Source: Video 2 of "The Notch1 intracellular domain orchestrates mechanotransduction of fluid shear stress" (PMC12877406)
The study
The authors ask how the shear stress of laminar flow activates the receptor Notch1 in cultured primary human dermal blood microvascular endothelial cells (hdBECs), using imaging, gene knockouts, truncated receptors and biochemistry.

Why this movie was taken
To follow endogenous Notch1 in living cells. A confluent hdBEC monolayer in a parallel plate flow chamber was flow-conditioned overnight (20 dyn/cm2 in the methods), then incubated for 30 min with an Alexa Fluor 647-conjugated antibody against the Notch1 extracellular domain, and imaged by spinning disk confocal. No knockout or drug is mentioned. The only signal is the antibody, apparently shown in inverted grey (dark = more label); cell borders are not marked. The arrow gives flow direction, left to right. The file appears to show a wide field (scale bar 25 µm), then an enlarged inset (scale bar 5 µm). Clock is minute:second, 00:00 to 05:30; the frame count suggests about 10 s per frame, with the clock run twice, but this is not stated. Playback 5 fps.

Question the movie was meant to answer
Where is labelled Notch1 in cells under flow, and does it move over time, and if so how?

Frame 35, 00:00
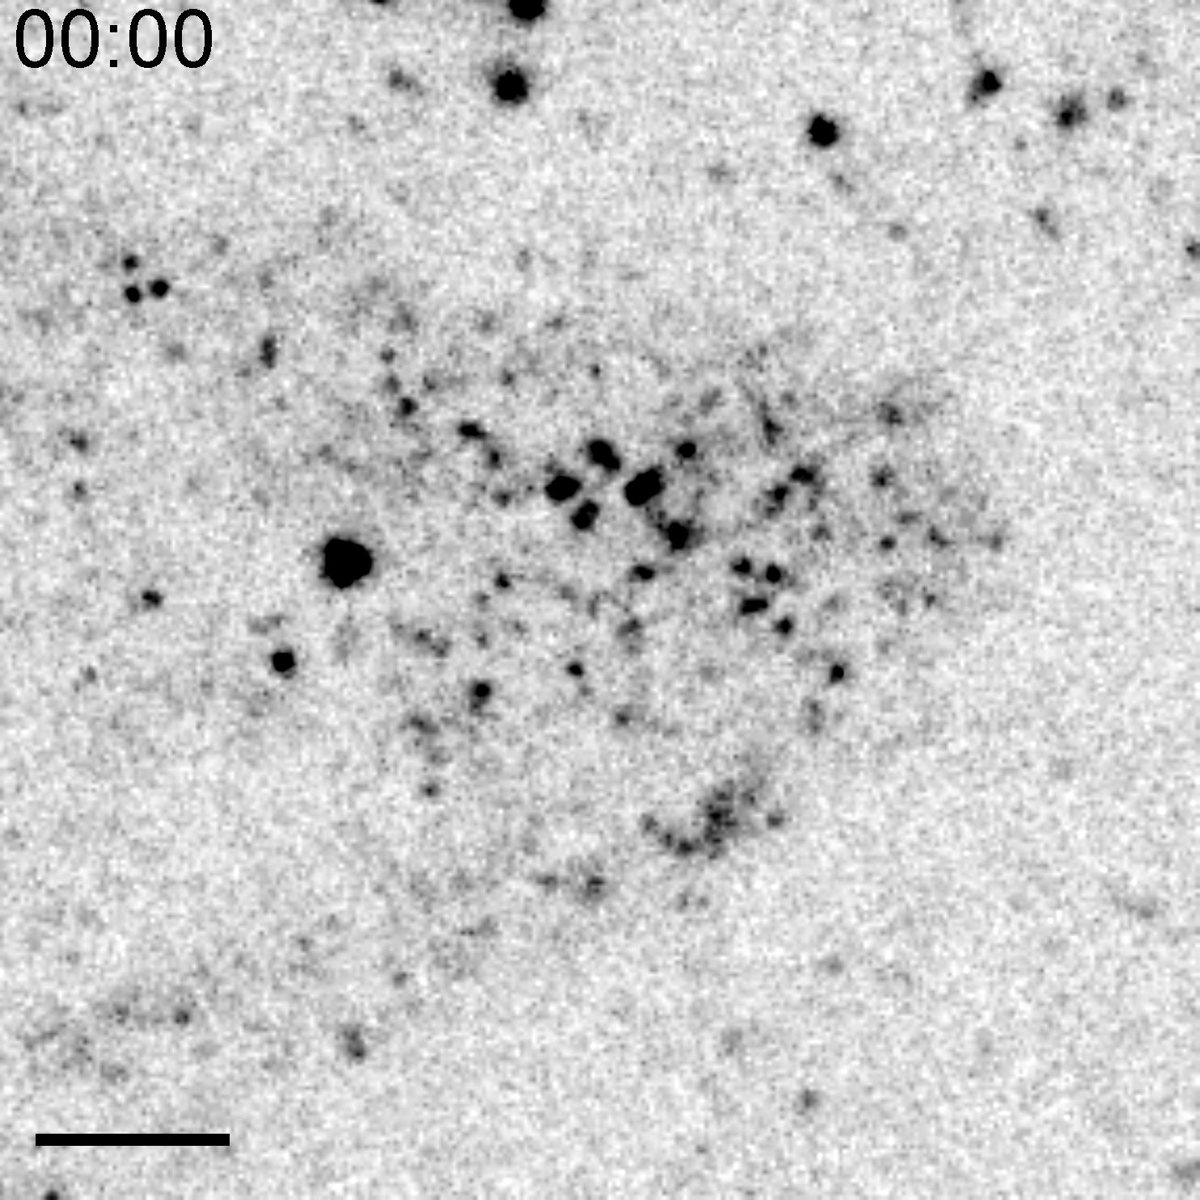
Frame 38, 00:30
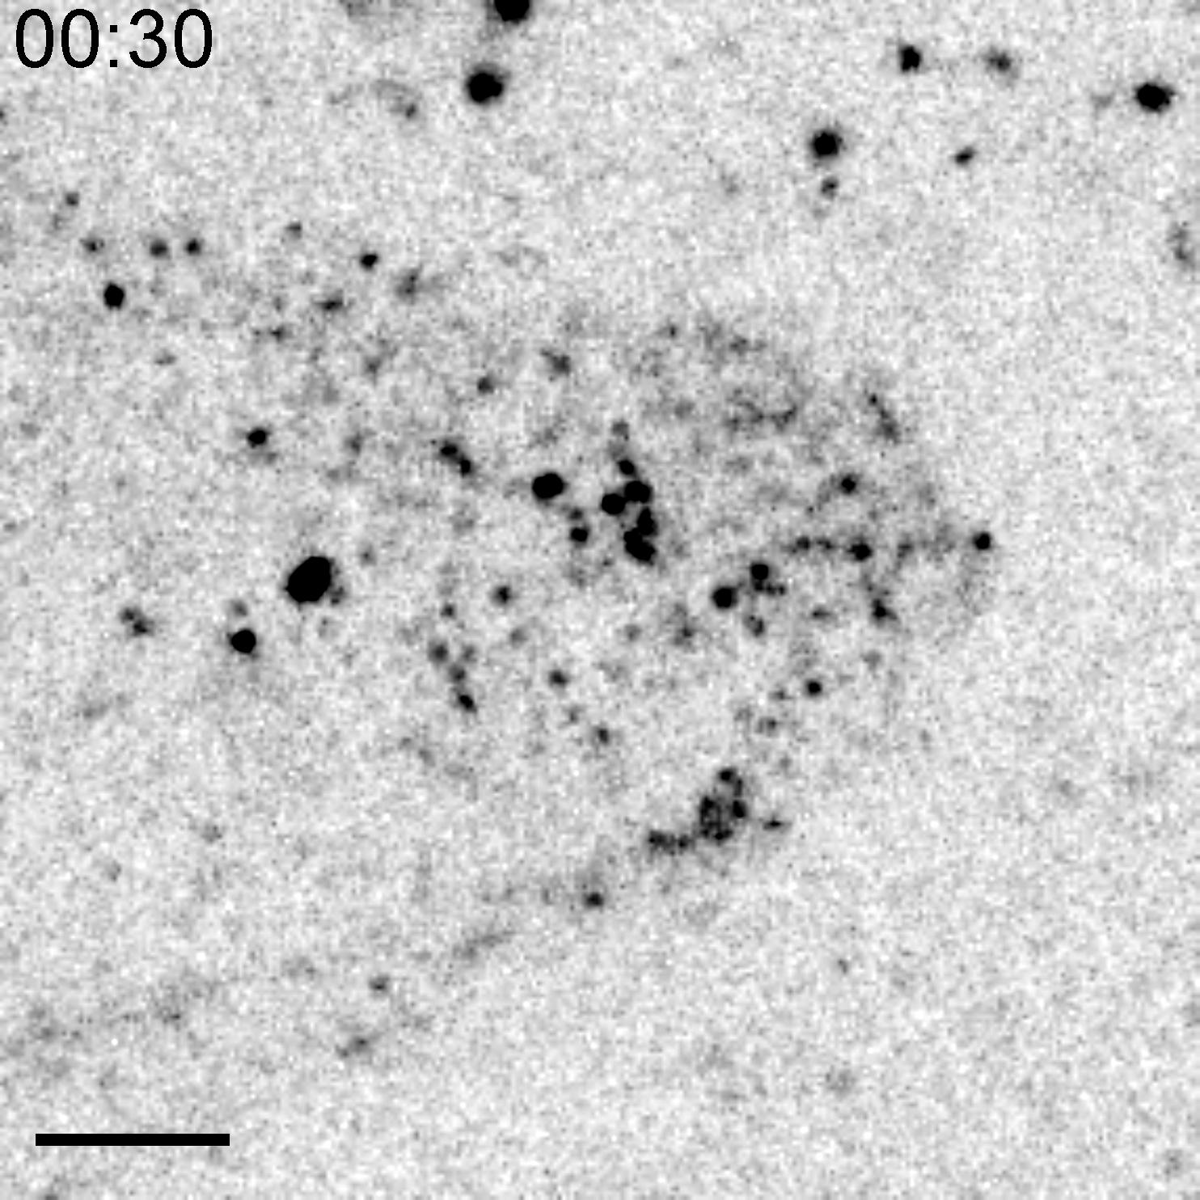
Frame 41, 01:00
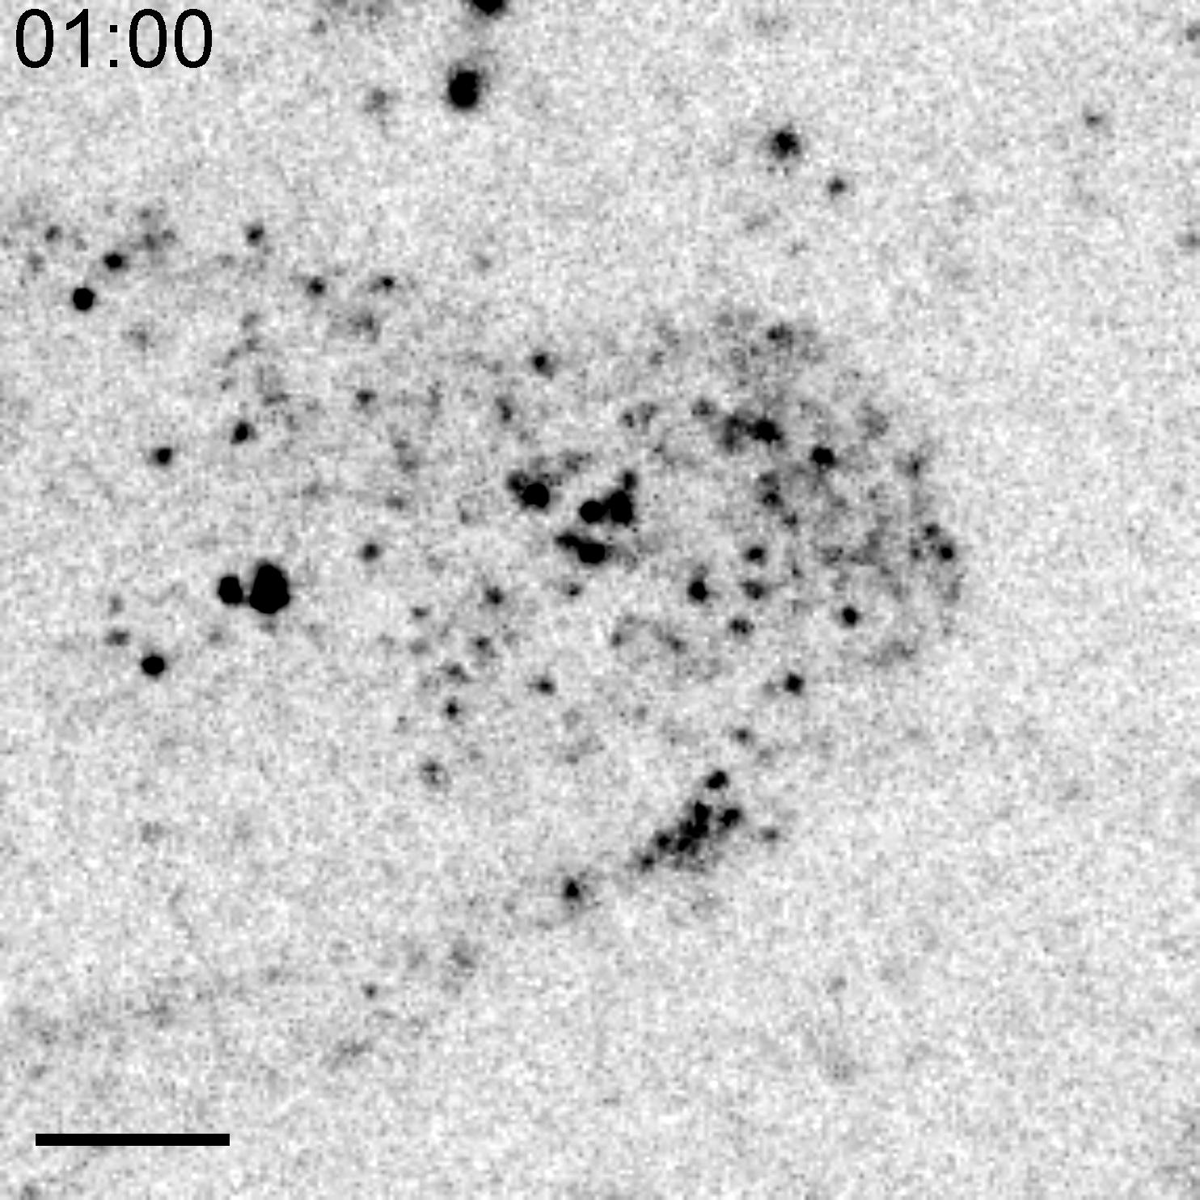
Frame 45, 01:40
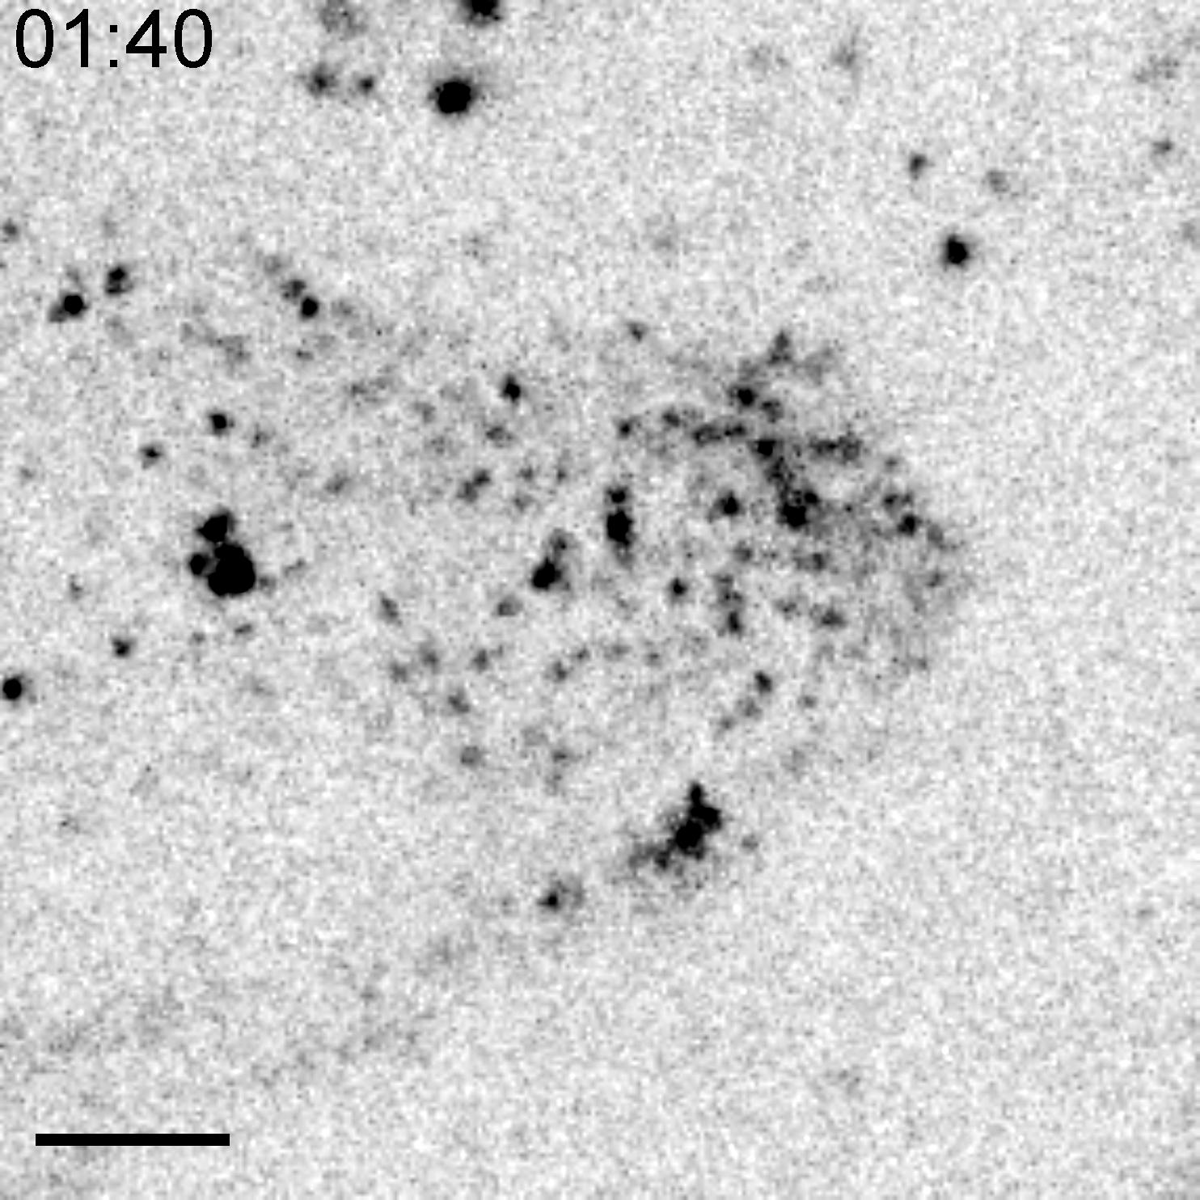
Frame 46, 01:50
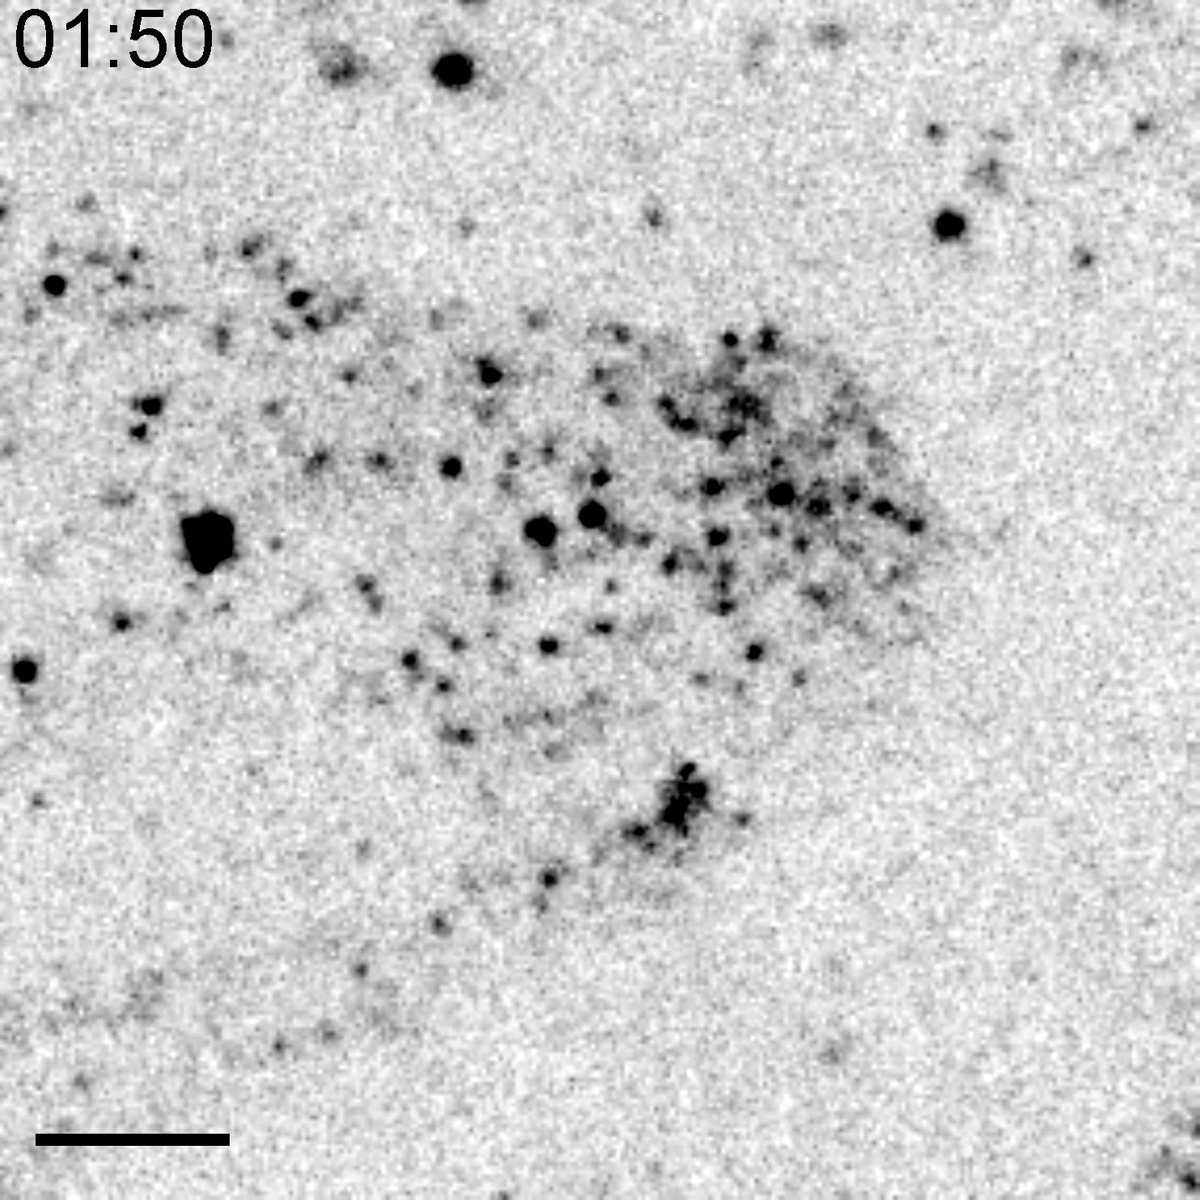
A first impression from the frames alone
The tip's broad Notch1 wedge condenses into a compact band over five minutes without clear loss. Seen: at 00:00 label is a loose wedge of spots and haze. By 04:50-05:30 it is a dense band of distinct puncta along the oblique rim, and the interior behind it is much emptier. The notes measured denser label in the front centre, thinner label behind and an unchanged total. Inference: this is redistribution rather than uptake or bleaching alone. It could be receptor clustering, antibody crosslinking, actin-driven convergence, or membrane thickening as the tip narrows. The cells had been under flow overnight, so a change within minutes is unexpected for a settled state.

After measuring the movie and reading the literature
Notch1 patch tightens at one cell's tip
In one boxed cell the loose patch of labelled Notch1 at the downstream tip becomes a tighter, brighter band over five minutes while label behind it thins; several neighbouring tips do something similar but not all, and neither the trigger nor the mechanism can be told from this movie.

The tests that would decide the cause cannot be run on this material: there is no membrane marker, z-stack, Fab or record of when flow ran. A test that could be run, whether all tips tighten together, came out against a single field-wide trigger.

An endothelial cell under flow gathers Notch1 at its downstream tip. In the boxed cell, 1 of 1, the patch does tighten. After removal of stage drift, rim label rises 24%, label just behind falls 20% and the lower interior falls 37%. Half the label ends up in about two thirds of its former area, which simulated dimming does not reproduce. The wide field shows it too.

Two parts of the first description fail. Conservation is not shown: outlined label falls 12%, background 11%, and large bodies leave the crop. Haze does not turn into more puncta: haze and spot number at the rim are flat, while spots brighten.

Resolved spots move rearward, rim included, and few go forward. The interior therefore empties at least partly by the rearward transport the paper reports. What brightens the rim is untested. The margin draws in after about 260 s, so shape change contributes late.

Do other tips do this? Of eight tips marked by the authors, six shrink below 0.9 and two do not; but 24 of 58 ordinary boxes also do (p = 0.04). The boxed tip itself is extreme (lowest 2.3% of random boxes). Nine perinuclear areas are mostly unchanged. The tendency is weak beyond the box.

The surprise assumed a settled cell. Methods place labelling on a rocker for 30 min before imaging, while Results say under flow. In Video 1 (one cell) a tip compacts after flow starts, without antibody, so recovery from interrupted flow is the leading guess. It is only about 30% likely, because tips differ in timing: five of eight shrinking tips reach 57-71% of their drop by 02:50, two reach 42% and 24%, and one has not begun. Clustering, membrane folding, antibody effects and focus remain open.

The paper shows this tip only from 04:30 to 04:50, to illustrate retrograde particles. Figures 1, 3, 4, S1 and S3 do not follow compaction. A reviewer raised clustering from this movie and the authors said it was not investigated. The nearest published case is VE-PTP turning from diffuse to dot-like at the downstream pole within minutes of flow. What is left as new is a live time course of one Notch1 patch.

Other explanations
1. Steady-flow receptor clustering before cis-endocytosis, as the authors suggest (about 25%). For: rim spots brighten without becoming more numerous; tips are not synchronous. Against: no direct evidence; surface and internal label cannot be told apart.
2. Membrane folding, cell thickening or tip retraction (about 25%). For: rim and lower margin draw in after about 260 s; Video 1 edges darken and fold. Against: outline nearly fixed during the first minutes, when most of the rim/behind change occurs. Test needed: a membrane marker; none exists.
3. Antibody-driven clustering (about 10%). For: an intact monoclonal on live cells. Against: Video 1 compacts without antibody, though under flow onset; of 9 perinuclear areas only 1 falls below 0.9 (0.87). Test needed: Fab; not available.
4. Focus, bleaching or display (about 10%). For: single plane; brightness flicker around 100-130 s; background -11%; 24 of 58 ordinary boxes also fall below 0.9, so part of the field-wide fall is not tip-specific. One of four cytoplasmic areas also falls to 0.78. Against: dimming does not change the half-label area; boxed tip lies in the lowest 2.3% of 300 random boxes; spots are followed leaving rearward. Test needed: z-stack; not available.

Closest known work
Nearest: PMC10086590 (opened, passages): in HUVEC, VE-PTP changes from diffuse downstream at 5 min of flow to dot-like at 10-30 min, with internalization. Same: diffuse-to-dots at the downstream pole within minutes. Different: another protein, fixed cells, static start.
PMC12877406 (source, opened): same tip, rapid polarization, retrograde particles, clustering proposed; no time course of compaction.
PMC5696341 (opened, passages): NOTCH1 ECD and ICD cluster downstream; repolarization about 30 min after flow reversal; fixed cells.
PMC11213468 (opened, passages): caveolin-1 clusters enlarge downstream under high flow and stay polarized 30 min after flow stops.
PMC1950497 (abstract only): antibody-induced patching and capping of a surface antigen.
Left as new: a live time course of one already polarized Notch1 patch tightening over minutes.

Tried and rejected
- Splicing or inset rendering: no repeated frames; inset matches wide field.
- Drift: corrected, effect remains.
- Bleaching alone: simulated, no effect on half-label area.
- Resolved spots migrating forward into the rim: tracks go rearward; shuffled frame order gives median -0.06 um/min.
- Haze turning into more puncta at the rim: flat.
- Band narrowing in all tips: mixed; minor axes change little in several.
- Synchronous field-wide trigger: claimed in my first draft, not supported on recheck.
- Strong tip specificity: my first p = 0.0007 used hand-picked tips and overlapping boxes; author-marked tips and a non-overlapping grid give p = 0.04.
- Conserved total: crop is open at the left edge.

